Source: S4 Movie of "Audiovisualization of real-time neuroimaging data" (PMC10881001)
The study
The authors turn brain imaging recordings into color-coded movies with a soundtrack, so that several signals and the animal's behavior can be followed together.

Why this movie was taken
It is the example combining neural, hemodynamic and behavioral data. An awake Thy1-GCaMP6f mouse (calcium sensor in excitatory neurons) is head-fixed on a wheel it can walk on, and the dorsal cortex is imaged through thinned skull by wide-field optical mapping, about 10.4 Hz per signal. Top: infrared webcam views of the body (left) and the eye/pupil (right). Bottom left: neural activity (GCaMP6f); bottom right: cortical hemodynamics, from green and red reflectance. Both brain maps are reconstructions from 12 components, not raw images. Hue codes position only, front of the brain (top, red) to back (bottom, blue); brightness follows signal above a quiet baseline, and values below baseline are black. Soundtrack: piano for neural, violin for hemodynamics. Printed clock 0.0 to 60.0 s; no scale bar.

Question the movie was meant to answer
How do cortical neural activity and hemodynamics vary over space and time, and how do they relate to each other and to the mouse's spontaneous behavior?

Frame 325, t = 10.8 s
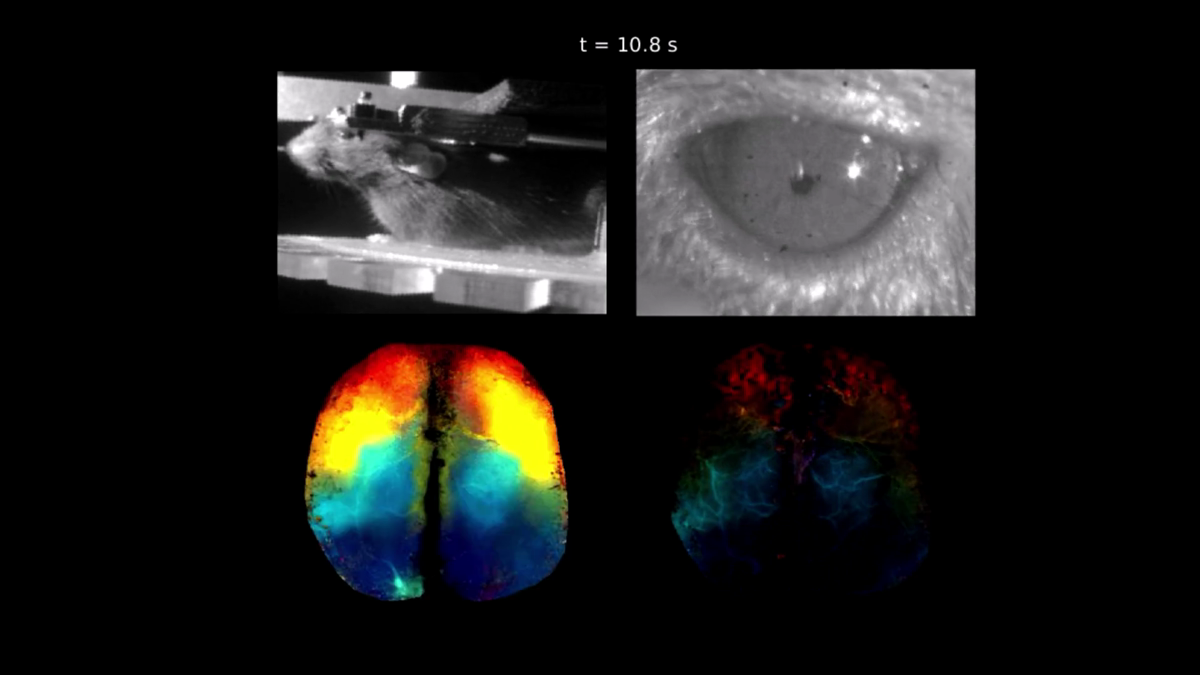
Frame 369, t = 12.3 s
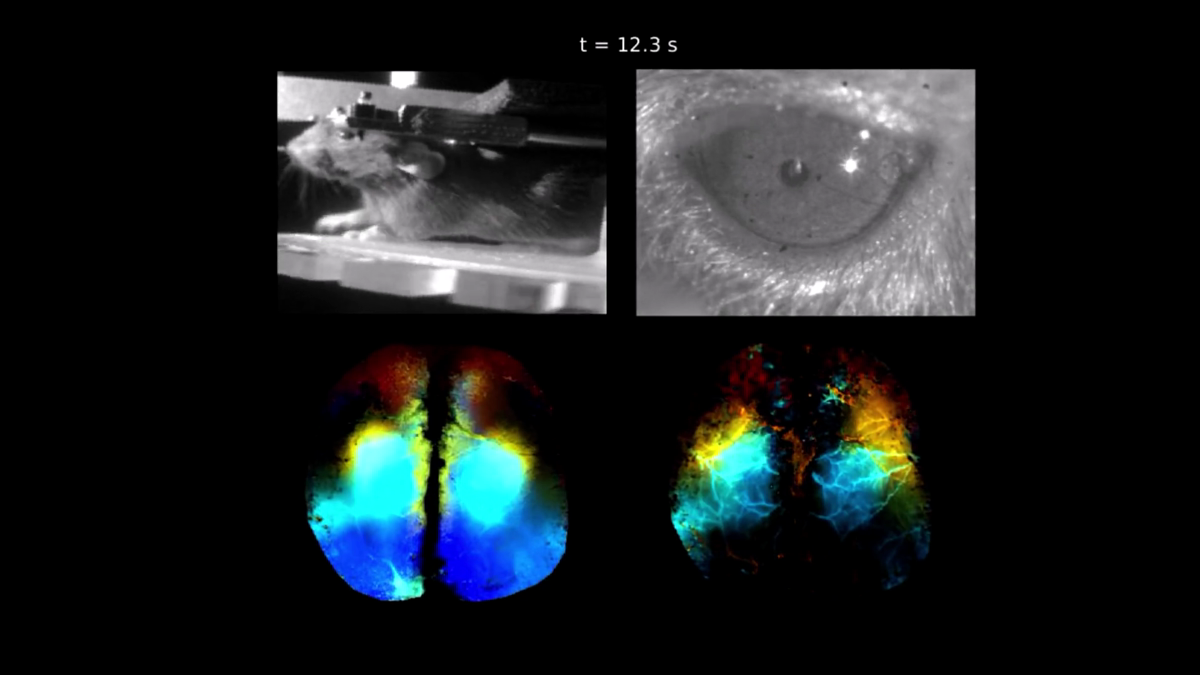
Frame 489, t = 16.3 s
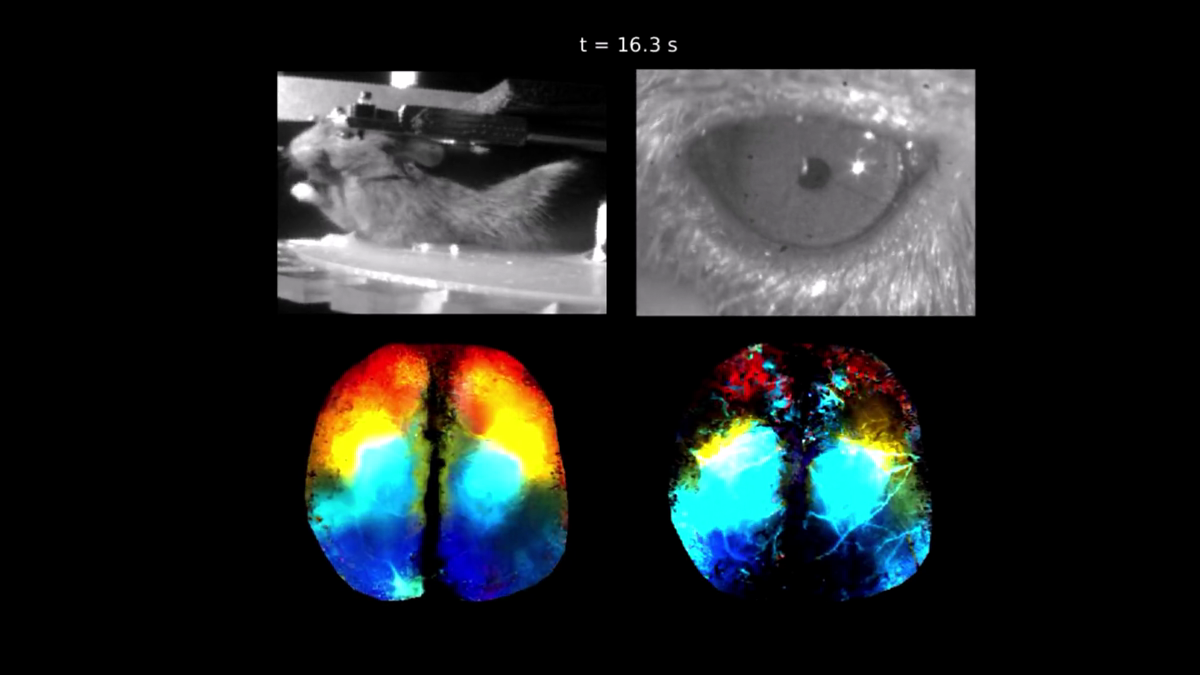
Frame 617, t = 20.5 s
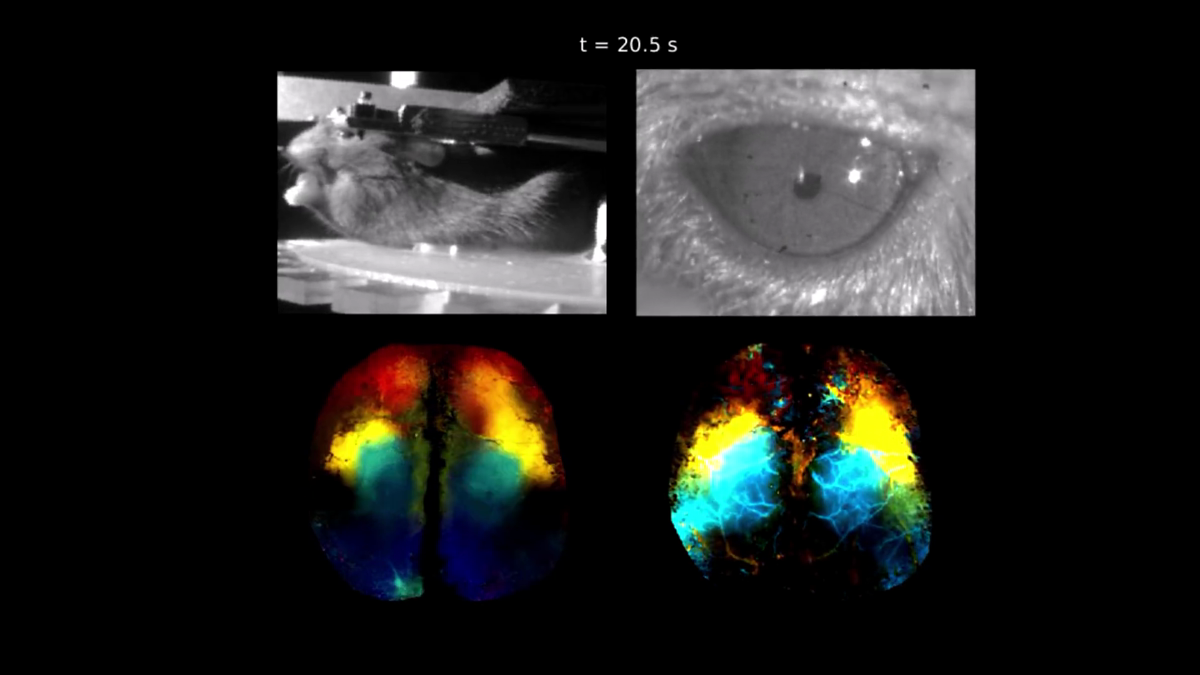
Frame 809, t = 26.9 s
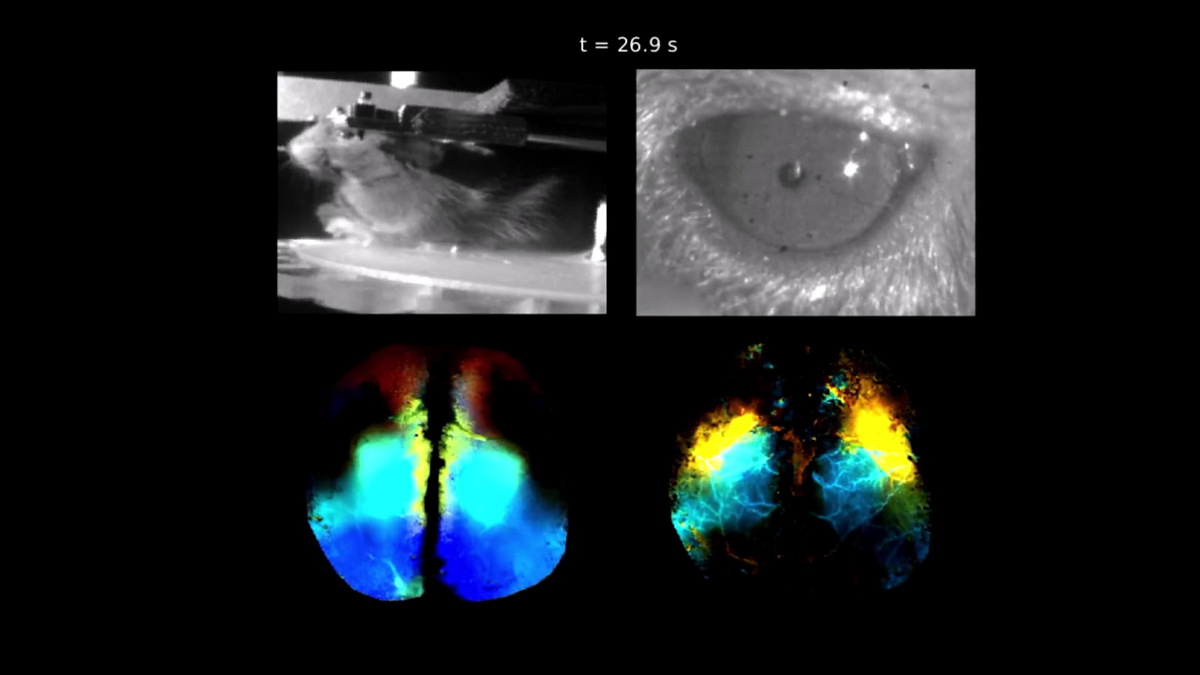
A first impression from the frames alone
The same large midline vessel switches component identity between behaviors, possibly tracing which cortex it drains. Seen: the midline vessel carries the anterior-type component code at 12.0-12.3 s and through probable grooming (18.8-26.9 s, to 27.4 s), when fine posterior vessels also take it. It carries the posterior-type code at 13.7 and 29.1 s, after limb and trunk cortex was active. A fixed vessel changing code contradicts a strict position-only hue and means different components dominate it. Inference: oxygenated venous blood from frontolateral cortex may dominate during grooming, and blood from limb, trunk and posterior cortex during walking. The notes mention sinus drainage but not this switch.

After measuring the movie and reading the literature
Brain vein's color switch is a display effect
A large midline blood vessel in a mouse brain movie turns from blue to orange while the mouse grooms, but the vessel is painted with a fixed mix of two colors and the blue one is blacked out when its signal falls below baseline, so the change does not show which brain area the blood came from.

First, what could not be tested: the raw sinus signal, its flow and its oxygenation are absent, and the display model fixes the lag at zero. The drainage idea therefore cannot be tested directly. This is one vessel, one mouse, one grooming bout.

Seen: the midline vessel, probably the superior sagittal sinus, really changes color. It is orange at 12.0-12.3 s and in 92 of 98 grooming frames, and blue at 13.7 and 29.1 s. Thin posterior vessels share the tint.

The colors do not sort by behavior. Blue is the resting state (104 of 104 frames before the first walk); orange also fills a third of the first walk and part of the second, and is absent from the third.

The Methods explain the rest. Each pixel is a fixed, non-negative mixture of 12 shared regional time courses with fixed colors, and below-baseline values are black. Fig 4C paints the sinus purple, a mixture, and shows it orange at 7.0-7.5 s. When the posterior course falls below baseline, orange is left. In 123 of 123 orange frames posterior-right blue was essentially zero; with posterior blue off and frontolateral red strong, the sinus was orange in 114 of 115 frames. Weights fitted only outside grooming gave the right label in 99 of 99 grooming frames, so grooming needs no new mixture. Fig 4B shows the most posterior course low through grooming. Pixels that flip between red and blue also occur in neural maps, here and in S1, where no blood is displayed.

Against a too-simple account: red also rises in grooming, and in 10 of 348 frames red exceeded blue while posterior blue was still on. A coarse predictor of nine cortical patches did poorly on held-out grooming (R2 0.74 red, -2.6 blue), probably because bright patches saturate. The pixel-wide prediction succeeds because all pixels share 12 time courses; it tests the display, not the physiology. Why the fit gave the sinus both colors is unknown.

The drainage reading also conflicts with details: sinus blue follows posterior cortex (r=0.96-0.97), while limb cortex stays bright in grooming after sinus blue has gone. The signal is total hemoglobin, in which veins are expected to change little (PMC5003860).

A real fall of posterior, perhaps sinus, blood volume in grooming remains possible. The nearest known result is early hemoglobin loss in large draining veins at locomotion onset (PMC11931294). Testing it needs raw, unclipped traces and several grooming bouts.

Verdict: true observation, display effect, low interest.

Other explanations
1. Venous drainage switching between territories: about 2%. The tests it needs (raw sinus trace, flow direction, oxygenation, lag) cannot be run here: W is fixed and lag is zero by construction, and the signal is total hemoglobin (CHBT). Against: one set of weights covers grooming and the rest (99 of 99 frames); sinus blue follows posterior, not limb, cortex, which stays bright in grooming while sinus blue is gone; blue is the resting state. For: the two weights could partly reflect shared blood, or equally shared systemic signals.
2. A real fall of blood volume in posterior cortex in grooming and at walk onsets, unmasking orange: compatible, as the input to the display effect. Posterior signal truly below baseline about 75% (Fig 4B H12); a fall specific to the sinus about 15%, untested because the sinus is only fitted with cortical time courses. Large draining and meningeal veins lose HbT early at locomotion onset (PMC11931294).
3. Baseline drift or illumination settling lowering the posterior course: about 20% as a contributor. For: blue starts high and declines over the first 10 s. Against: it returns after grooming.
4. Image motion of the vessel: under 3%; broad posterior cortex loses blue at the same time.
5. Compression or saturation at the sinus: under 2%; the sinus is unsaturated, though frontolateral and limb cortex saturate.

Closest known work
PMC10881001 (source, opened): same data; Fig 4C already contains the mixed-weight sinus and its orange state, without comment. Nearest to the observation.
PMC11931294 (opened at passages), nearest biology: in awake mice draining veins near the sagittal sinus and meningeal veins lose HbT early at locomotion onset, before cortical HbT rises. Same: large midline veins, HbT, behavior. Differs: raw vessel ROIs, locomotion not grooming, no territory switch. Nothing established as new remains here beyond that paper; blood volume in the sinus during grooming is only an open question.
PMC5003860 (opened at passages): NNLS unmixing of vascular compartments; veins expected to show strong HbR decreases with minimal HbT change, so HbT reads oxygenated outflow poorly.
PMC6893036 (opened at passages): locomotion changes blood volume by region and oxygenation in tissue, arteries and veins; no sinus-territory claim in the passages read.
PMC4922613 (not opened, abstract only): local plus global hemodynamic components, a lead for shared signals.
PMC4181491 (not opened, abstract only): most dural vessels constrict in locomotion.

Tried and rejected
Lag of sinus against cortex: zero, but imposed by the model, so no evidence on transit. Limb cortex as the source of sinus blue: rejected. Behavior as the switch variable: rejected, since orange occurs in walking and blue at rest. Nine-patch predictor: failed on held-out grooming, so not used as the main evidence. Frontolateral red alone for sinus red: only r=0.87. Six literature searches found no behavior-dependent sinus territory switch; not proof of absence. A first script ran out of memory after saving the crops.

